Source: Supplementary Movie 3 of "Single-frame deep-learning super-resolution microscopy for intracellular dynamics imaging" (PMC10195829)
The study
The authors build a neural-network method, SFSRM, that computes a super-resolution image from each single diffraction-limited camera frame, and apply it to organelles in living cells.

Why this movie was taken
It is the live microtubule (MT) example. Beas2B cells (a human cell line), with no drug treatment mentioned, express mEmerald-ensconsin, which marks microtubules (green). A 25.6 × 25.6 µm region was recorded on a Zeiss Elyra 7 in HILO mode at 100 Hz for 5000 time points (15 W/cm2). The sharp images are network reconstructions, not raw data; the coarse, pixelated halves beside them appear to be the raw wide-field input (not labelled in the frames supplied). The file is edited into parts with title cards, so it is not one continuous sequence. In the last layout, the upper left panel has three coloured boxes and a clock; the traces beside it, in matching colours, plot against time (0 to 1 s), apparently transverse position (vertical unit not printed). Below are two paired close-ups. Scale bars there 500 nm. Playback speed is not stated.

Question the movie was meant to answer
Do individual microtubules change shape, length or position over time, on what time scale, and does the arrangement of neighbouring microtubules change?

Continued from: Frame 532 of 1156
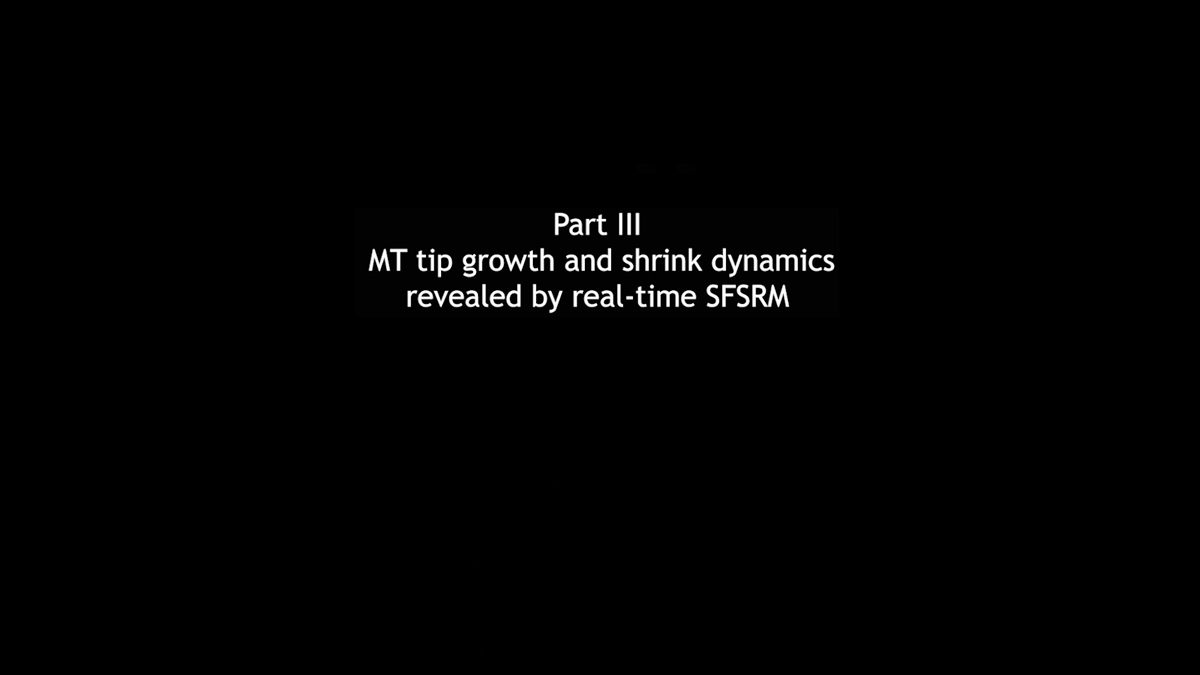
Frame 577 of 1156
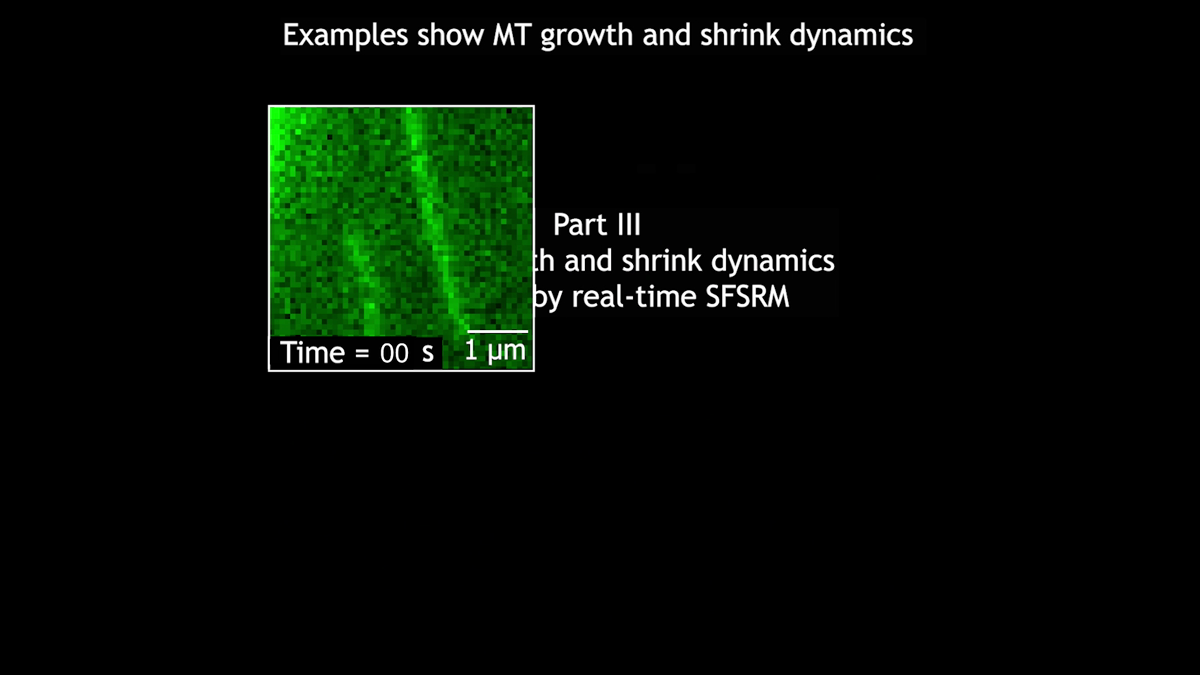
A single microtubule with an apparent free end is the starting point for this growth and shrinkage example, but at 0 s no length change can be seen yet. Only the noisy raw input is shown. The shape and the longer neighbour identify it as the isolated filament of the sparse area whose upper end advanced slowly in Part I. It rises about 1.6 µm into clear view and fades out in open cytoplasm, more than a micrometre from that neighbour. With so little crowding, a length change should be easier to tell from the neighbour exchange that complicated the bundles.

That end could be a dynamic plus end, but ensconsin coats the whole lattice and does not reveal polarity, and the filament could instead tilt out of focus there. The long microtubule beside it can serve as a reference: if the short end moves while this neighbour stays put, whole-field drift is unlikely. At the typical growth rates I gave, a few seconds should move the tip clearly beyond the blur; at the slower rate seen in Part I it would take longer. The short filament's other end is out of view, so sliding will be harder to exclude.

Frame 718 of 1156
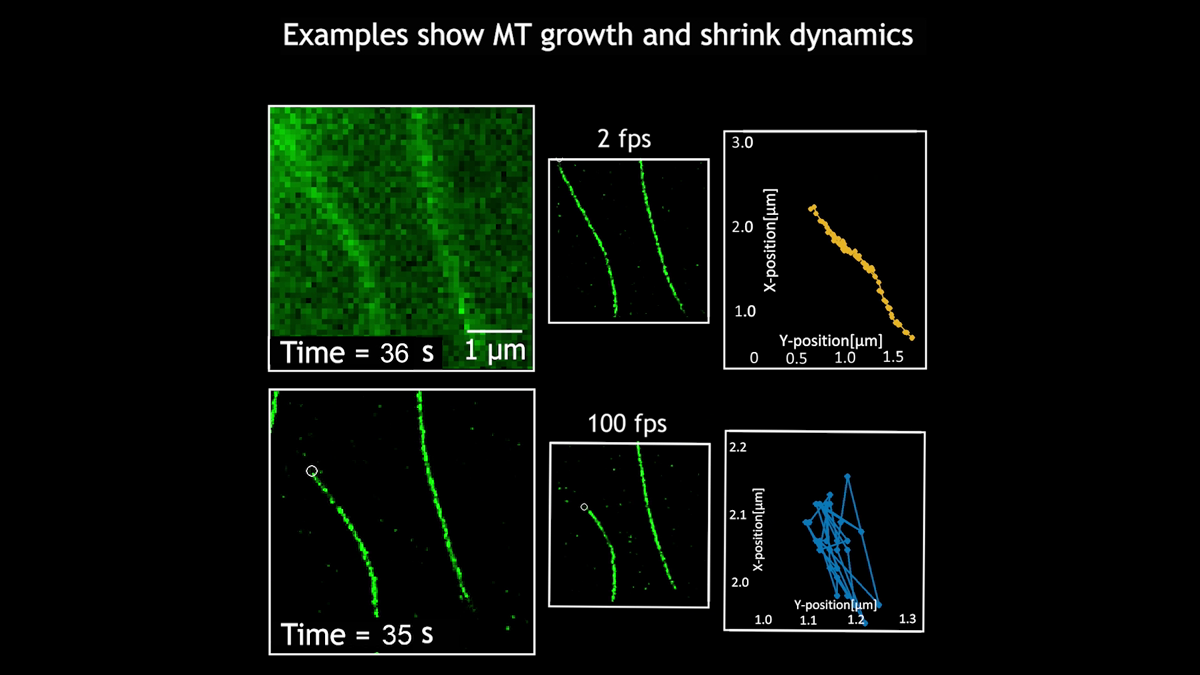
The short microtubule is growing from its free end, slowly and with one slower stretch. Its curved lower part and the long neighbour stay almost fixed while new length appears toward the upper left. That argues for tubulin addition rather than whole-field drift, though sliding along its own path remains possible. In the clocked reconstruction the tip advances about 0.7 µm by 15 s, barely moves until 28 s, then resumes. The raw filament, averaged over several seconds to beat noise, runs ahead and never stops: it gains about 0.05 to 0.06 µm/s overall, slows to roughly 0.03 to 0.04 between about 17 and 27 s, and nears the corner of the field by about 38 s. The reconstruction's 0.03 µm/s is therefore probably too low, because it drops the weakly labelled end, and the apparent stall is really a slowdown.

The 2 fps trace advances about 1.9 µm on its printed axes, with points crowding partway, as a slowdown would give. One apparent retreat coincides with a dim filament, so shrinkage is not established. At 100 fps the tip jumps about 0.1 µm along its axis without net advance; this is too fast for assembly, so probably uneven detection of the end.

This agrees with the slow advance of the same end in Part I.

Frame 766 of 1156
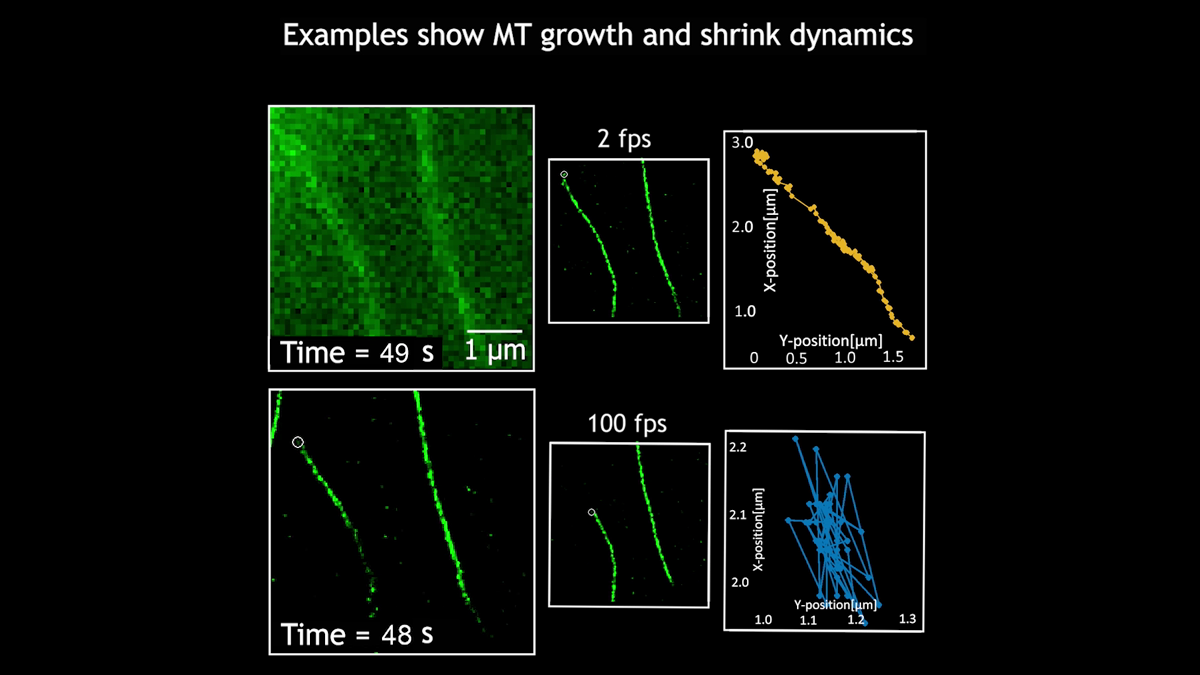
The microtubule has probably kept growing until its end reached the field's corner. In the averaged raw input the filament extends to that corner from about 38 s and stays visible there throughout, so any later growth would be out of sight or hidden beside the other filament present there. The 2 fps trace advances another 0.9 µm on its axes, mostly early, before its points crowd together; that crowding may mark the edge of the view rather than a real stall.

Catastrophe and rescue are not shown. The clocked reconstruction's end leaps about 1.3 µm by 39 s, falls back about 1.5 µm by 42 s, then fluctuates. The retreat speed would suit depolymerisation, but the raw filament does not shorten, and the lower lattice also fades at 48 s. Weak distal signal is therefore the likelier cause. Delayed MAP7 loading cannot explain the raw view's lead over the reconstruction either, since both use the same label.

At 100 fps, the end scatters over about 0.25 µm, mainly along the filament, without net advance. Tubulin exchange cannot be separated from localisation noise on this scale.

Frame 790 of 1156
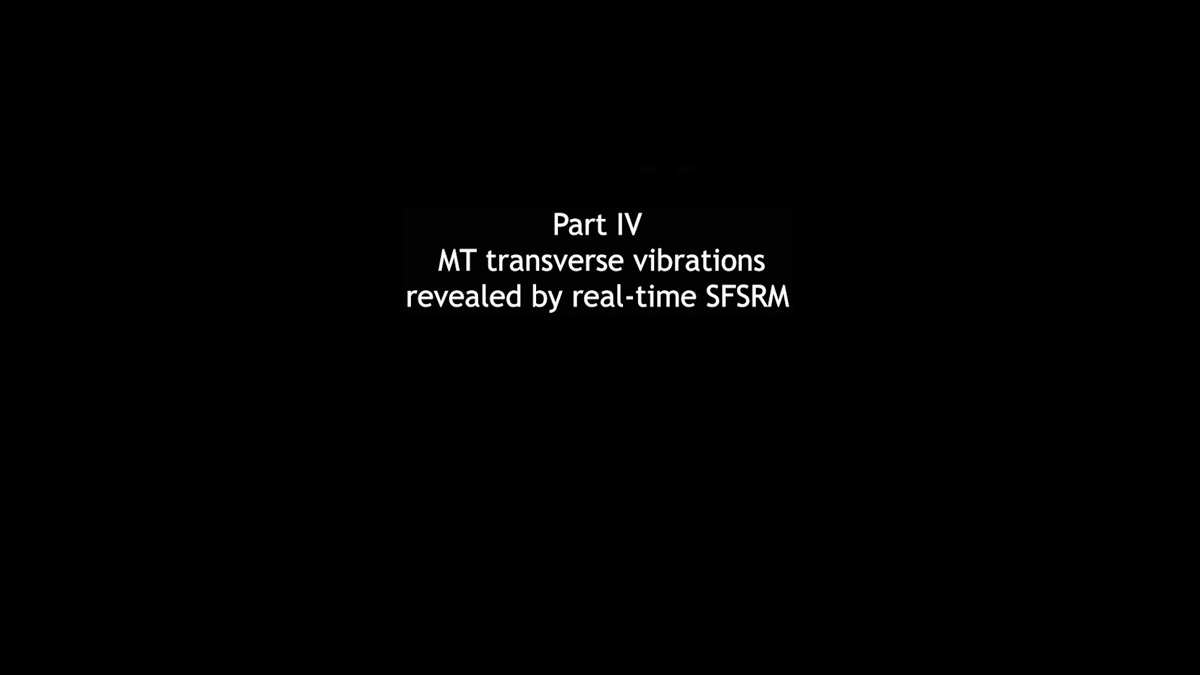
The growth record closes with the microtubule's slow extension unresolved beyond the corner of the view, and with no catastrophe shown: the 2 fps trace adds nothing. In the clocked reconstruction, the lower stretch that had faded at 48 s is continuous again at 49 s, while the long neighbour stays put. Reassembling that much lattice in about a second would far exceed known growth rates, which supports my reading of weak detection. The marked end moves up about 0.3 µm, within its earlier fluctuations.

The movie now turns to transverse vibrations, but no microtubule is visible yet. Water and cytoplasm damp motion at this scale so strongly that inertia is negligible, so a microtubule should not ring like a string. Sideways fluctuations would instead need continual thermal or motor-driven forcing, with bending stiffness and the surrounding network pulling it back. Nearby points on one stiff filament should then move together, whereas localisation noise should be largely independent between them, at least beyond the optical blur.

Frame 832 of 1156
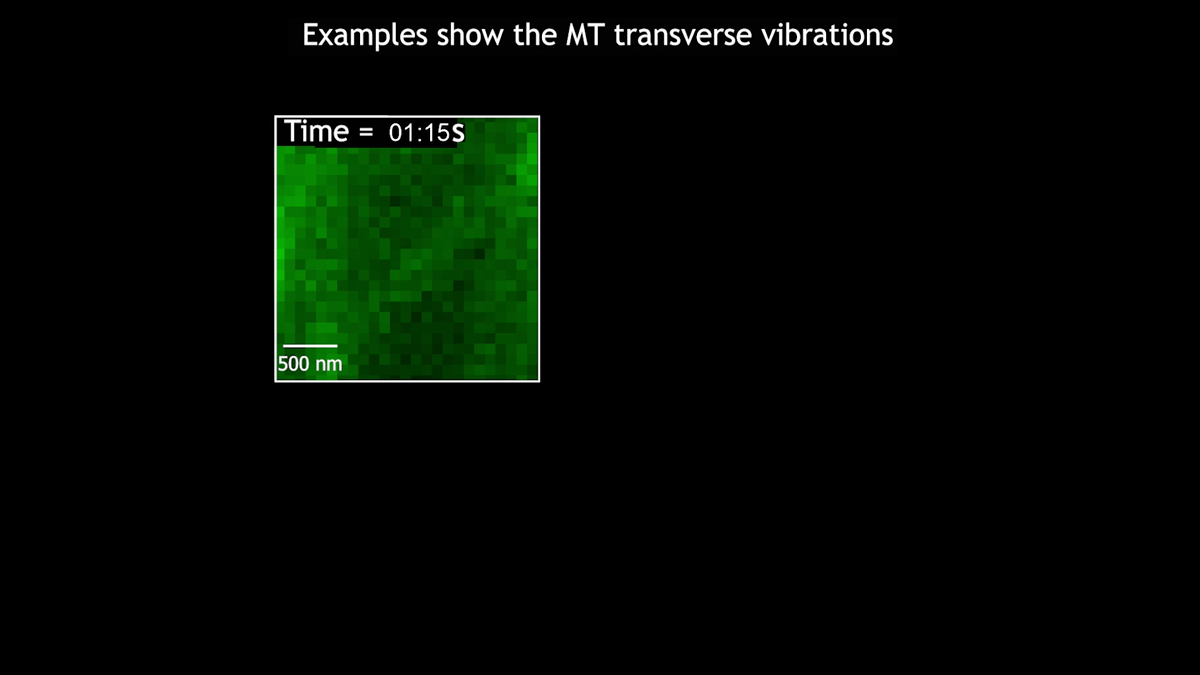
The microtubule chosen for this example is probably the faint oblique ridge crossing the dimmer cytoplasm, with brighter ensconsin signal, probably from neighbouring microtubules, along the left and upper right edges. Only one noisy raw view is supplied, so its vibration cannot yet be judged. The clock reads 01:15, which means 1.15 s, or 0.75 s if its small digits again count in sixties.

A typical microtubule pinned about 2.5 µm apart, roughly the width of this region, should bow sideways thermally by only 10 to 20 nm, a fraction of the roughly 100 nm pixels here. Bowing grows steeply with unsupported length, reaching about 100 nm over 10 µm. Larger swings would therefore suggest long unsupported stretches or active forces from motors, organelles or actomyosin. The fastest thermal bends could also average out within 10 ms, while a signal this weak makes localisation noise a serious alternative for small displacements.

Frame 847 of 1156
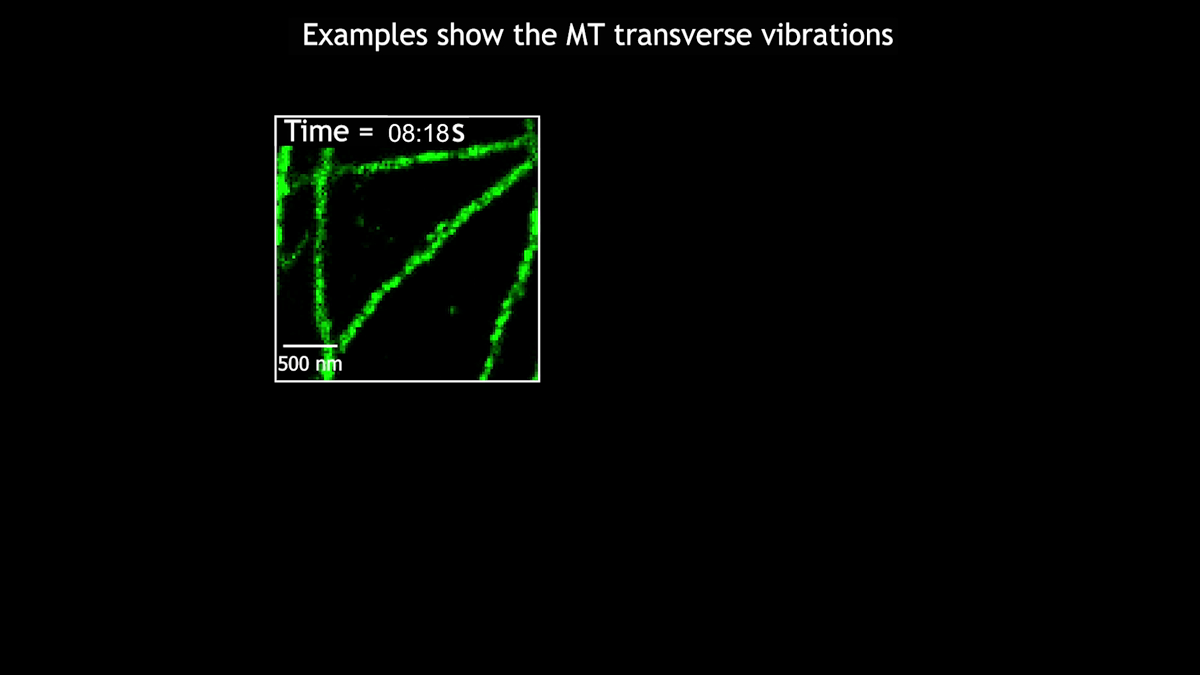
The oblique microtubule forms a nearly straight span about 2.2 µm long between apparent crossings with two neighbours, which supports my reading of the faint ridge. If it is held at those contacts, a short stiff span should bow thermally by only about 10 nm. Between the two reconstructed views it keeps its course to within several tens of nanometres, though its middle becomes uneven and briefly double, which could be a small sideways move or noise. The steeper neighbours also stay close to their paths, so no clear vibration is established yet.

The clock advances in steps that fit counting 10 ms frames in sixties, so 01:15 is probably 0.75 s and these two views lie about 0.4 s apart. In that time a side filament loses most of a 1 µm stretch while the upper microtubule appears extended across its neighbour. Both changes outpace typical disassembly or growth, so intermittent reconstruction of weak ensconsin signal is likelier.

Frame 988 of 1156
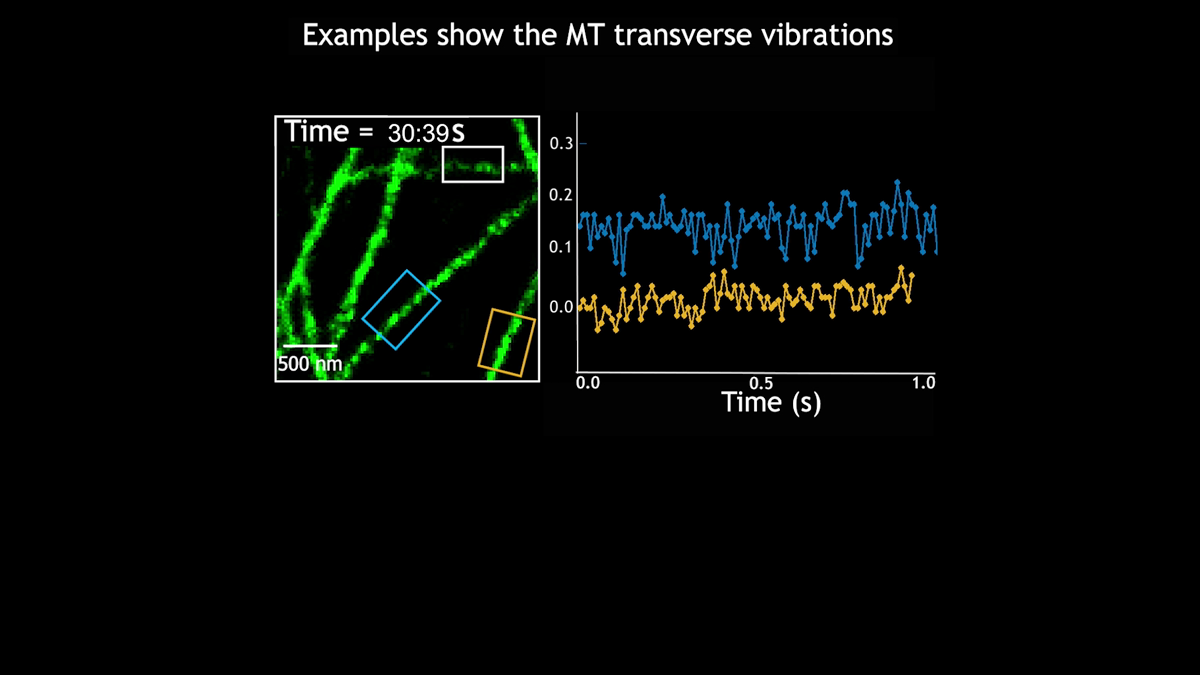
The microtubules now show slow displacement that is clearly real and fast jitter that is much less certain. Between 08:18 and 30:00 (about 13 s if the clock counts in sixties), the steep filament seems to swing by several hundred nanometres at its upper crossing while its lower contact barely moves, as others appear beside it. The oblique one shifts roughly 0.2 µm, mostly in the last few seconds, and its whole 2 µm span moves together, as a stiff filament should. The filament at the right edge moves less, which favours local forces from motors, organelles or linked neighbours over drift.

At 100 Hz the outlined stretches stay on course. Their traces, drawn one after another rather than in step with the clock, jitter irregularly around nearly constant positions, with full ranges of about 0.16 and 0.11 (probably µm) without clear rhythm; typical excursions along the filaments are nearer 20 to 25 nm. That fits confinement by an elastic network rather than ringing. Unlike the slow shift, the jitter is not shared along the oblique span: points half a micrometre apart move together only partly, and points a micrometre or more apart hardly at all, with no memory from one 10 ms frame to the next. A stiff filament held at its crossings should bow as a whole, so most of this jitter is probably localisation noise spread over the optical blur, and the spread is an upper limit on real motion.

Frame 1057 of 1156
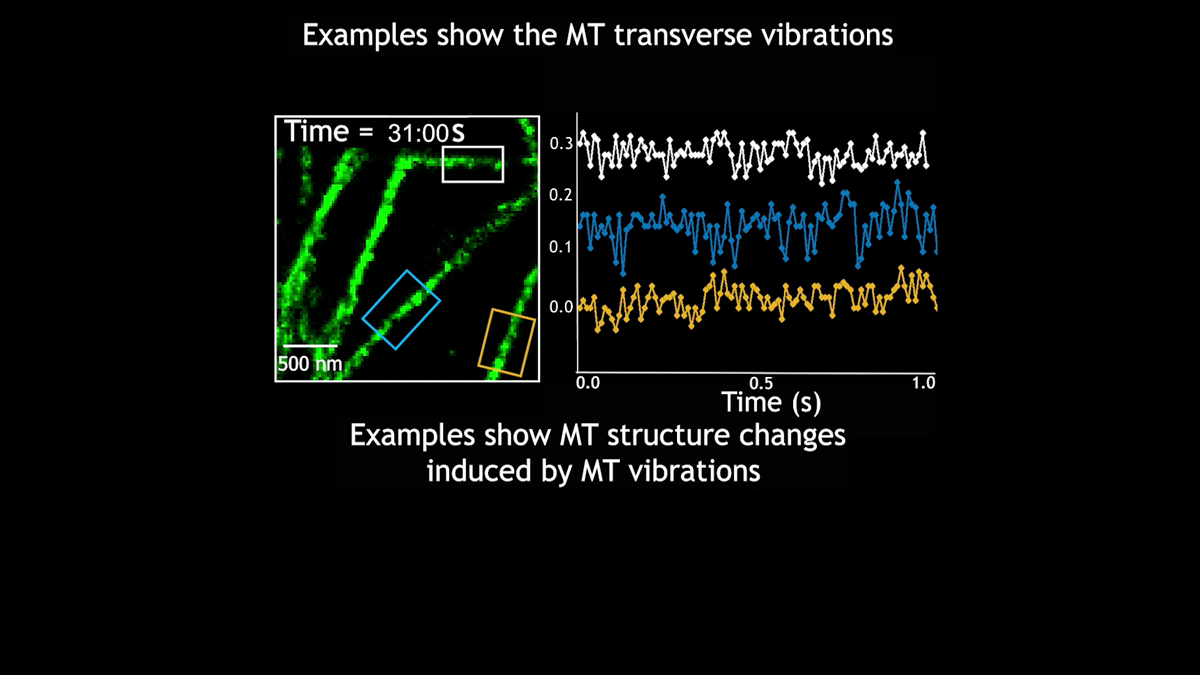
The third outlined microtubule, the horizontal one, is also confined: its completed trace wanders over about 0.1 (probably µm) for 1 s, without clear rhythm or lasting drift. A range from about 100 points includes rare extremes. In the traces, typical excursions look near 25 nm here and 35 nm for the oblique filament, yet followed directly in the images the two jitter alike, about 25 nm each, so a difference in free span or anchoring is not established. The strongly labelled steep filament jitters least, about 15 nm, as localisation noise would predict, although tighter anchoring could do the same. All of these lie close to my 10 to 20 nm thermal estimate, so no active force is needed to explain them. Repeated identical positions suggest coarse measurement steps, adding noise.

Over roughly 0.2 s of clock time, neighbouring microtubules keep their contacts. The horizontal filament's link to its left neighbour only flickers, and the oblique one's upper half dims without leaving its path.

The new heading attributes structural changes to vibrations, but none is shown yet. Sideways motion could bring filaments within reach of crosslinking MAPs or motors; supporting that would require displacement before a lasting change in contact.

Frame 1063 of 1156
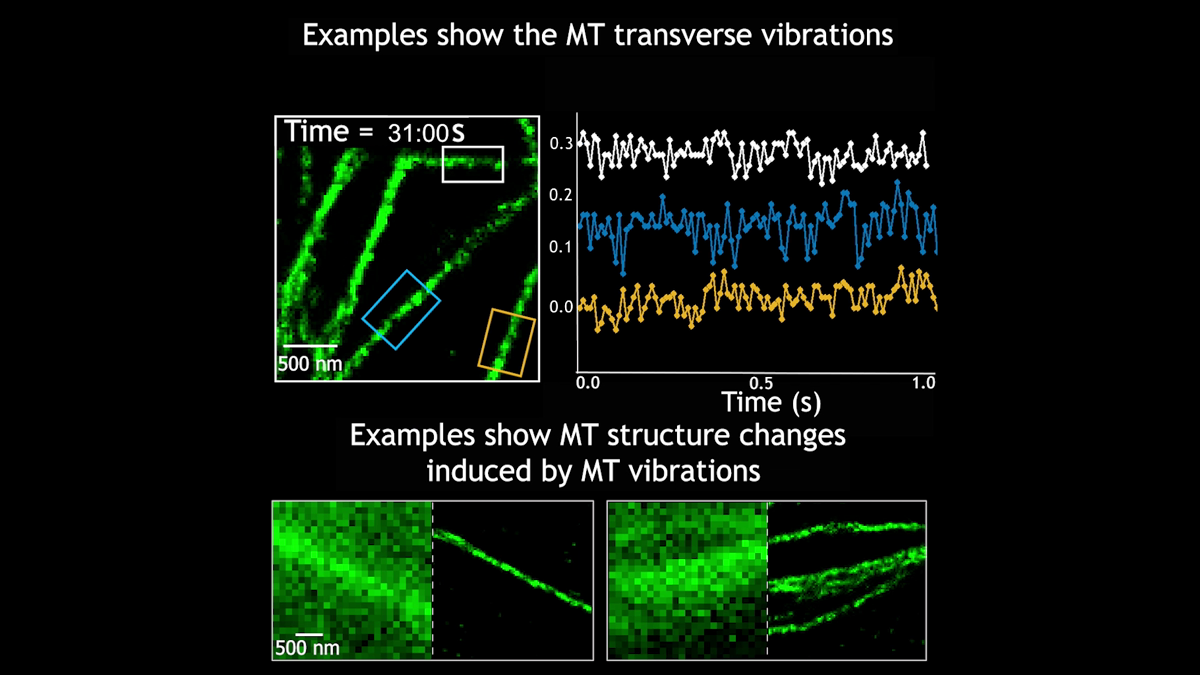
No microtubule has yet changed contacts here: the vibration view and its traces are held, and the two new examples show only starting arrangements. In the first, one apparent strand about 3.2 µm long is broader and faintly double for roughly its first half micrometre. It could be two microtubules lying together and parting at that end, but the raw input shows one blurred ridge, so uneven reconstruction is possible.

In the second, the lower filament starts about 0.8 µm from the middle strand and joins it at the far side, while the upper one remains separate. The middle strand looks frayed and probably holds more than one microtubule.

Excursions of a few tens of nanometres, themselves partly noise, could not close the wide gaps, but near the junction they could bring lattices within reach of crosslinking MAPs or motors. Contact there might then spread or retreat like a zipper. Larger displacements would probably need longer free spans or active forces.

